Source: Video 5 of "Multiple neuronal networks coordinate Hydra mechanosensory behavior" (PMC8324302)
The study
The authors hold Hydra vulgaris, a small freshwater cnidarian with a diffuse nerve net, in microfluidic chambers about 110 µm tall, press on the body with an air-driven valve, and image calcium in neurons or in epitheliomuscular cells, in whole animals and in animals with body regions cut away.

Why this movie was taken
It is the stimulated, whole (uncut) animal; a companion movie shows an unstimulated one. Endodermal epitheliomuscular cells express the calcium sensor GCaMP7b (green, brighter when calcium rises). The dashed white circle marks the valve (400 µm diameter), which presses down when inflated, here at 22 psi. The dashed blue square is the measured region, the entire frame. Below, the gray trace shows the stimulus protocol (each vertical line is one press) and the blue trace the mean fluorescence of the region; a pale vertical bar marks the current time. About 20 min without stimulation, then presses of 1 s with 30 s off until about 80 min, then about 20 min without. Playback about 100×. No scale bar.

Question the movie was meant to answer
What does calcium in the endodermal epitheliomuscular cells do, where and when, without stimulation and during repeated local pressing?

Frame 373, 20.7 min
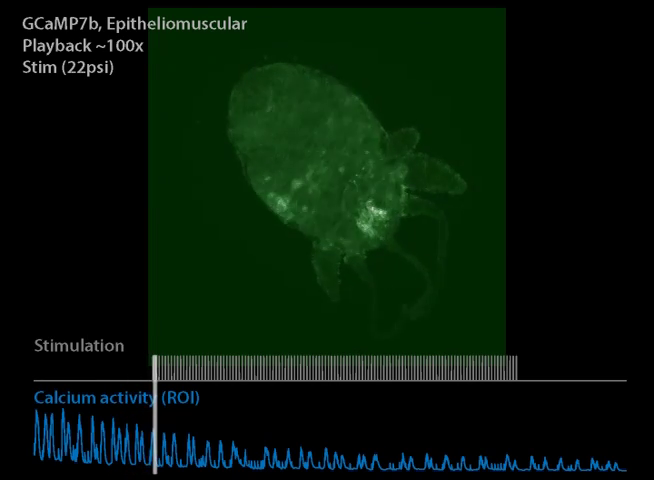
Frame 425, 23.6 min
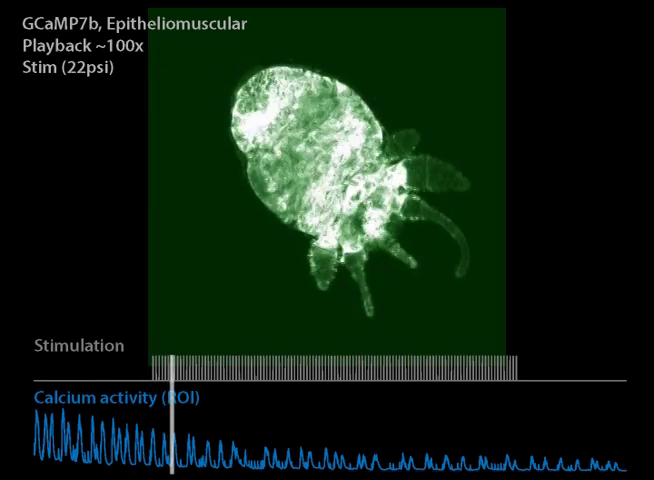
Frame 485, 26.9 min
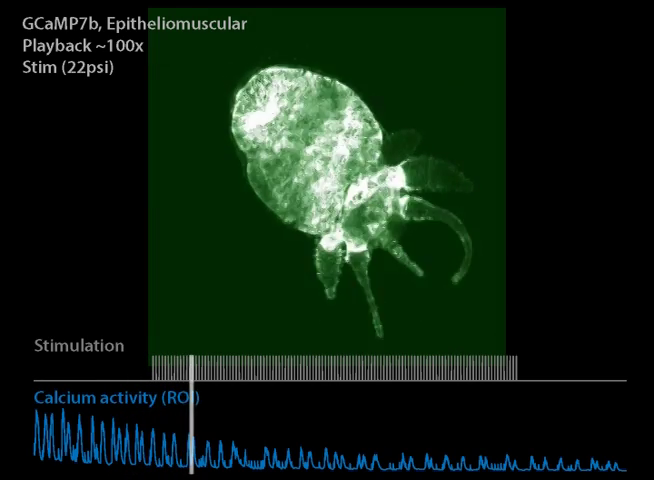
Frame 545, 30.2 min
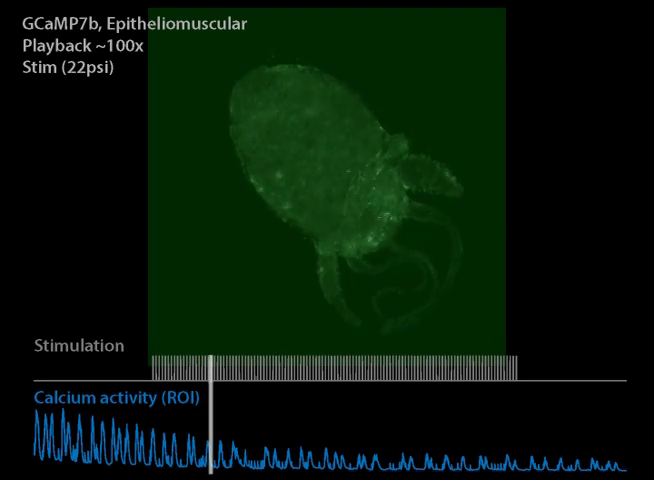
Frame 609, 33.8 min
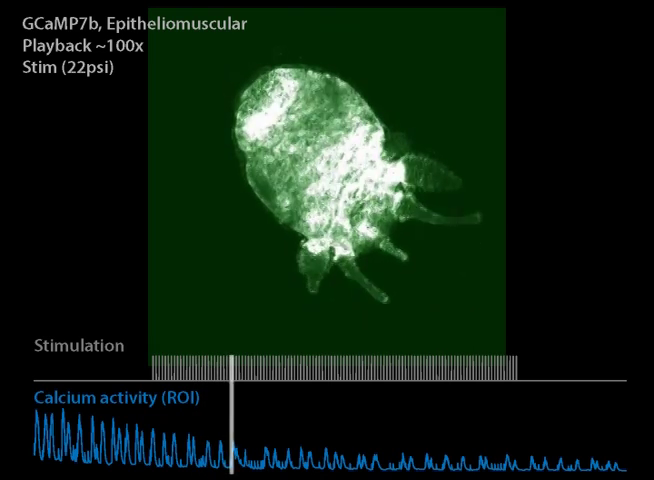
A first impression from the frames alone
Presses evoke weak, widespread calcium rises that do not trigger or pace the full bursts. Seen/measured in the earlier notes: about 118 presses gave only about 32 bursts, with no significant clustering of burst onsets after presses. Yet 23 of 25 small trace peaks came within about 15 s after a press mark, where roughly half would be expected by chance. Brightness also fluctuated at the press period of about 31 s, and the unstimulated companion showed neither feature. Examples are the rises at 37.3 and 68.0 min, both with tentacle shortening. Inference: mechanical input reaches the endodermal muscle through a weak graded pathway that usually fails to engage the burst generator. Compression raising the optical signal is the main alternative, although tentacle shortening far from the valve argues that some responses are real.

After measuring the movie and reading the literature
Touch evokes single whole-body muscle pulses in Hydra
In one pressed Hydra, all 17 small calcium peaks drawn during pressing fell within 6 seconds of a press, while large bursts kept coming about every 140 seconds; the small peaks are most likely the single contraction pulses the authors already describe.

Hydra contracts in bursts, trains of fast pulses that are each a synchronous calcium rise through the muscle sheet. The first reader read small rises after presses as a weak graded input that fails to engage the burst generator. The deciding tests (press-aligned 16 Hz data, a calcium-insensitive marker in muscle, several pressures) cannot be run on these files.

The small rises are real and follow the press clock. On the printed trace 17 of 17 small peaks during pressing lie within 6 s of a tick (p=1e-5), and the tick period wins over every other. Quiet ticks carried a peak in 12 of 27 cases, positions half a cycle away in 0 of 21. Whether the rise begins after the press is not resolved: 8 of 17 are drawn just before it. Once a 1.1% clock mismatch is corrected, the images agree: 10 of 10 quiet events fall in the first third of the cycle. But 4 of 4 events outside pressing do too, by chance or bias, so the images alone do not settle it. The rise is largest at and just oral of the valve and extends beyond 0.75 mm aborally (p=0.0006), where the paper measures negligible displacement.

Across other movies, locking is clear in headless, borderline in footless and absent in body-column endoderm, and not seen in two unstimulated animals. Numbers are small throughout.

The likeliest cause is ordinary: a single contraction pulse. Small events during pressing resemble the four outside it in map (r=0.83) and height. The source paper defines this response, reports that stimulated contractions are mostly single pulses, plots the press-aligned endodermal rise and shows GFP animals lack it, though that GFP is in neurons. Decline with distance from the valve is left unexplained, and 'graded' is untested.

For bursts the claim divides. Pacing is not seen in this animal: mean interval 134, 142 and 141 s before, during and after pressing. Footless and neuron movies, however, show shorter intervals during pressing, on few onsets. Triggering is open: mid-rise onsets are unlocked (p=0.21), yet the feet of the same 26 bursts are locked (p=0.009), as in footless, headless and neuron movies but not unstimulated or body-column ones. A pulse merging with a burst that was coming anyway could give some of this.

The paper pools pulses with bursts and reports no obvious entrainment. What remains new is small: an unchanged burst rate in one animal.

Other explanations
1. Compression or motion raises the optical signal (8% as main cause). For: strongest near the valve; no marker in this movie. Against: the paper's GFP animal has no whole-frame rise and a dip under the valve (neuronal GFP, not muscle); rise far from the valve; tentacle shortening in both cited events; no lock in the pressed body column (only 7 peaks).
2. A separate weak graded pathway that fails to engage the burst generator, the reader's view (10%). For: small size, decline with distance, 15 of 27 quiet ticks without a peak. Against: a single pulse looks weak beside a summed burst. One pressure only, so grading is untested; what the paper shows rising with pressure is response probability.
3. Presses also start some bursts (about 45%; compatible with the best explanation). For: burst feet locked in whole (n=26, p=0.009), footless (n=32, p=0.0003), headless (n=8, p=0.013) and neuron movies (n=35, p=4e-6); mid-rise onsets also locked in neuron (p=0.002) and, at one of two thresholds, footless (p=0.009; other 0.32). Not in two unstimulated (p=0.10, 0.99) or body-column (p=0.57) movies. Against: not at mid-rise in the main movie; an evoked pulse just before a spontaneous burst would merge with it and give false locking.
4. Chance or drawing artefact (2%): 17 of 17 near ticks, tick period best, off-phase positions empty.

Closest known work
PMC8324302 (source, opened) is nearest: same press-evoked whole-body endodermal calcium, single-pulse excess, GFP control, no obvious entrainment. Left as new: only that burst timing, taken apart from single pulses, showed no change of rate in one animal. PMC7452734 (opened, passages): muscle pulses synchronous over the tissue and grouped in contraction bursts; no pressing in the passages read. PMC3882753 (not opened, abstract opening only): innexin-2 nerve cells and spontaneous contraction. PMC8144215 (not opened, abstract opening only): neuron subset forming a motor circuit.

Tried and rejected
Detecting valve inflation in the valve disc: no usable signal at one frame per 13 s. Folding all frames with the cursor as clock: failed because of movie-trace drift. Large peaks in the main movie: no lock (n=29, p=0.21). Files for Videos 10 and 11 are swapped relative to on-screen text. Trace under the axis label is clipped before column 205, so pre-press burst intervals rest on few, clipped onsets. Burst intervals elsewhere, before / during / after: unstimulated whole 119 / 104 / 123 s, footless 199 / 95 / 119, headless 318 / 438 / none, body column 205 / 182 / 151, neuron 115 / 89 / 159; too few to test.

